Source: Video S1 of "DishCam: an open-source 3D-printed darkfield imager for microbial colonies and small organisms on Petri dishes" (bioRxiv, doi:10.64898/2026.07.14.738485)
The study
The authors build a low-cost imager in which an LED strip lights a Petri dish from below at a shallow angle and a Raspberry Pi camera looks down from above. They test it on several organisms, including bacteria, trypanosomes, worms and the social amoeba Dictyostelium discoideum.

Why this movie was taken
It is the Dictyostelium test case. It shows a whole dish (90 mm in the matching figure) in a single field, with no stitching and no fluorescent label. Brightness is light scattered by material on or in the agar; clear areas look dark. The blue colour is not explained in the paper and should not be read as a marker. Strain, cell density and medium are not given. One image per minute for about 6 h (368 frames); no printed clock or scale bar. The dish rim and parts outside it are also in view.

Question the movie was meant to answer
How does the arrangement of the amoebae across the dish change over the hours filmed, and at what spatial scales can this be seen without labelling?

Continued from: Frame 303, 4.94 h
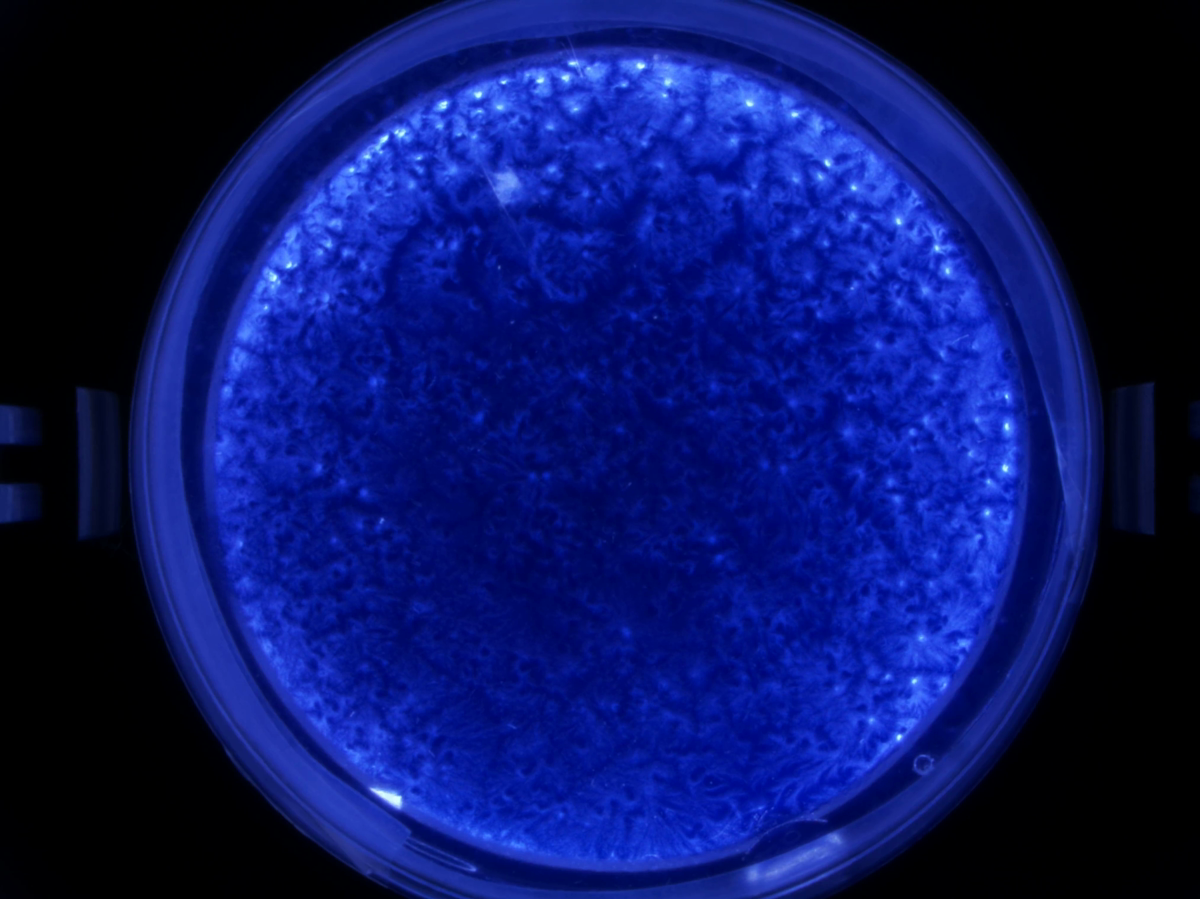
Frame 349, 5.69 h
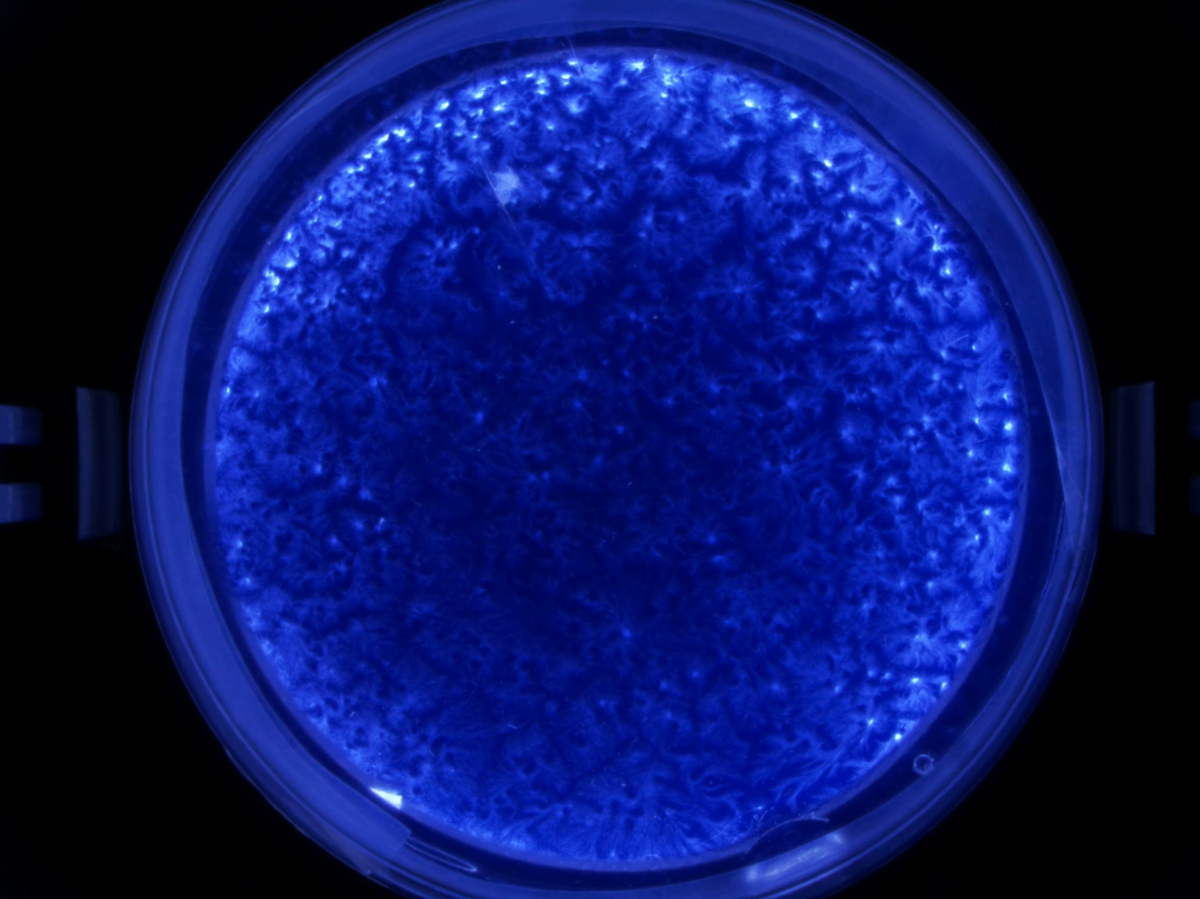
The amoebae are carrying aggregation further, and the test I set at 4.94 h is now largely met: over 45 minutes many presumed mounds brighten and sharpen in place, while the hazy layer around them breaks into distinct branching threads and the dark gaps widen. Brightening centres beside emptying ground are best explained by cells flowing inward along streams, although no individual cell is resolved. New bright points also appear among the older ones near the rim, so some territories are probably subdividing or starting late.

The middle is catching up. Several faint centres there hold position, brighten and acquire radiating threads. They lie roughly 5 to 10 mm apart, against about 2 to 4 mm near the rim, perhaps because sparser cells start fewer successful signalling centres, though dim mounds could be missed.

The change is steady, and many streams remain extended, so collection is incomplete. The dish-wide rhythm has not returned, but the small patch beside the rim still shows faint inward-moving bands every 10 to 20 minutes, irregularly spaced, so local cAMP waves probably continue there. I see no slugs or fruiting bodies.

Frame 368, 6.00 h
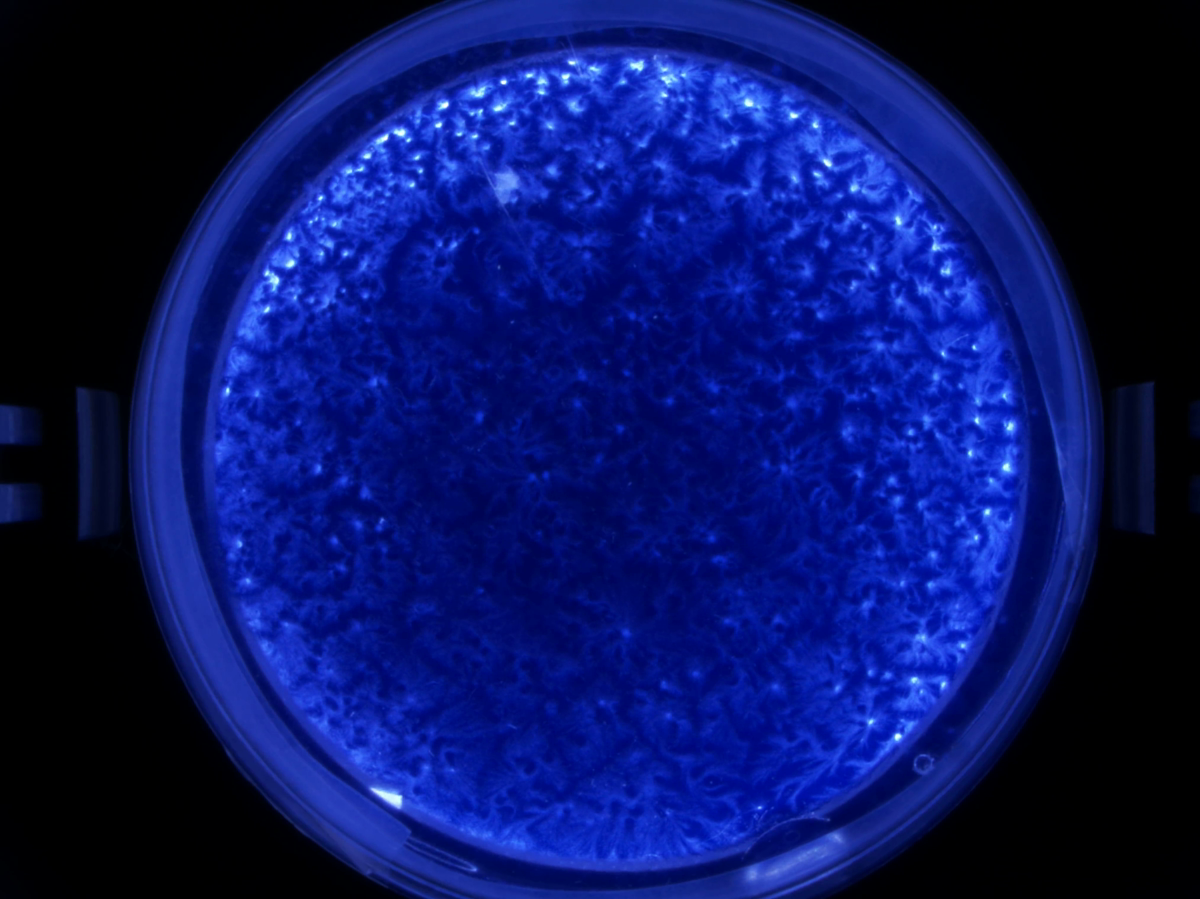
The amoebae are still streaming, and in these 19 minutes territories mainly become sharper, while a few more bright centres emerge along the rim, including its lagging side. Midway between the middle and the rim, several centres become clearer stars, some about 5 to 7 mm across, with distinct arms and darker ground between them. Cells probably draw into narrower streams as they follow cAMP and adhere to one another, which in other work occurs head to tail as well as side by side. The change is gradual and fits crawling: at the rate assumed earlier, cells would cover only about 0.2 mm.

Most presumed mounds near the rim keep their places, with modest brightening. In the middle, threads persist but several faint centres do not clearly brighten, so collection there probably lags, or those mounds are too small to track. Arms several millimetres long could take hours to empty, so aggregation is unfinished. No dish-wide rhythm is detectable in this short interval, which does not show that cAMP relay has stopped. I see no slugs or fruiting bodies.

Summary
Starving Dictyostelium amoebae are known from other work to relay cAMP pulses and crawl toward the source, joining into streams and then mounds. Here a haze, probably condensation, cleared mostly within the first 0.2 h, too fast for crawling. From about 0.4 to 3.0 h the population did not gather, but it was not idle. From about 1.1 h, faint bands of altered scattering swept through the layer at roughly 0.5 mm per minute, most strongly near part of the rim. Their interval there shortened from about 13 minutes to 7 to 7.5 minutes by 3.0 h, as expected of relayed cAMP. Narrow gaps opened near that rim from about 3.0 h. The dish-wide rhythm faded below detection by about 3.6 h, and bright centres, probably early mounds, multiplied from about 3.7 h, with threads around them by 4.15 h. Streaming reached most of the dish by 4.9 h and the middle followed. By 5.7 to 6.0 h many centres had brightened in place, branching streams had sharpened and the ground between them had darkened, as expected if cells flow inward. Streams were still extended at the end, with no slugs or fruiting bodies seen. Single cells and cAMP itself were not observed.

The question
The movie answers this well for the large-scale pattern. The amoebae go from a patchy layer with no net movement but travelling bands (1.90 h) to streams and centres across most of the dish (4.90 and 6.00 h). Unlabelled scatter shows threads a few tenths of a millimetre wide, centres 2 to 4 mm apart near the rim, star-shaped territories about 5 to 7 mm across, and a rim-to-middle delay over centimetres. Comparing successive minutes also reveals waves about 6 mm apart early and 3 to 4 mm apart later, although they change brightness by only about half a per cent or less. It does not resolve single cells or show flow within streams. Early condensation (0.00 to 0.18 h) and uneven lighting limit reading brightness as cell density.

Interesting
First, the waves precede gathering by nearly two hours and their interval almost halves before the first gaps open. In other work a rising wave frequency triggers collective migration (PMC10027319), and the period of light-scattering waves falls during aggregation (PMC6478855). I am confident of the rhythm and its shortening, and fairly confident that it reports cAMP relay, because nothing here measures cAMP. A cAMP reporter imaged alongside, or caffeine to block relay, would test it. I could not match wave sources to later mounds.

Second, aggregation leads near part of the rim, where centres are also closer together than in the middle (5 to 10 mm). The waves begin there first and keep a shorter interval: at 2.3 h about 8.5 minutes, against about 10 in the middle and 11 to 12 at the opposite rim. Timing does not depend on brightness, and the opposite rim forms few mounds, so edge lighting alone cannot explain the lead. Denser cells may relay cAMP sooner, as in a model (PMC6408547), but earlier starvation there could do the same. Plating known densities would separate these.

Third, early spots and ring-like groups occupy ground that later frays into threads, and the waves modulate the spots more strongly than the gaps. They are therefore probably patches of cells, not droplets, and initial patchiness may bias where streams form. Confidence is moderate for their identity and low for the bias. Comparing a cell-free dish, then correlating early spots with later centres, would help.

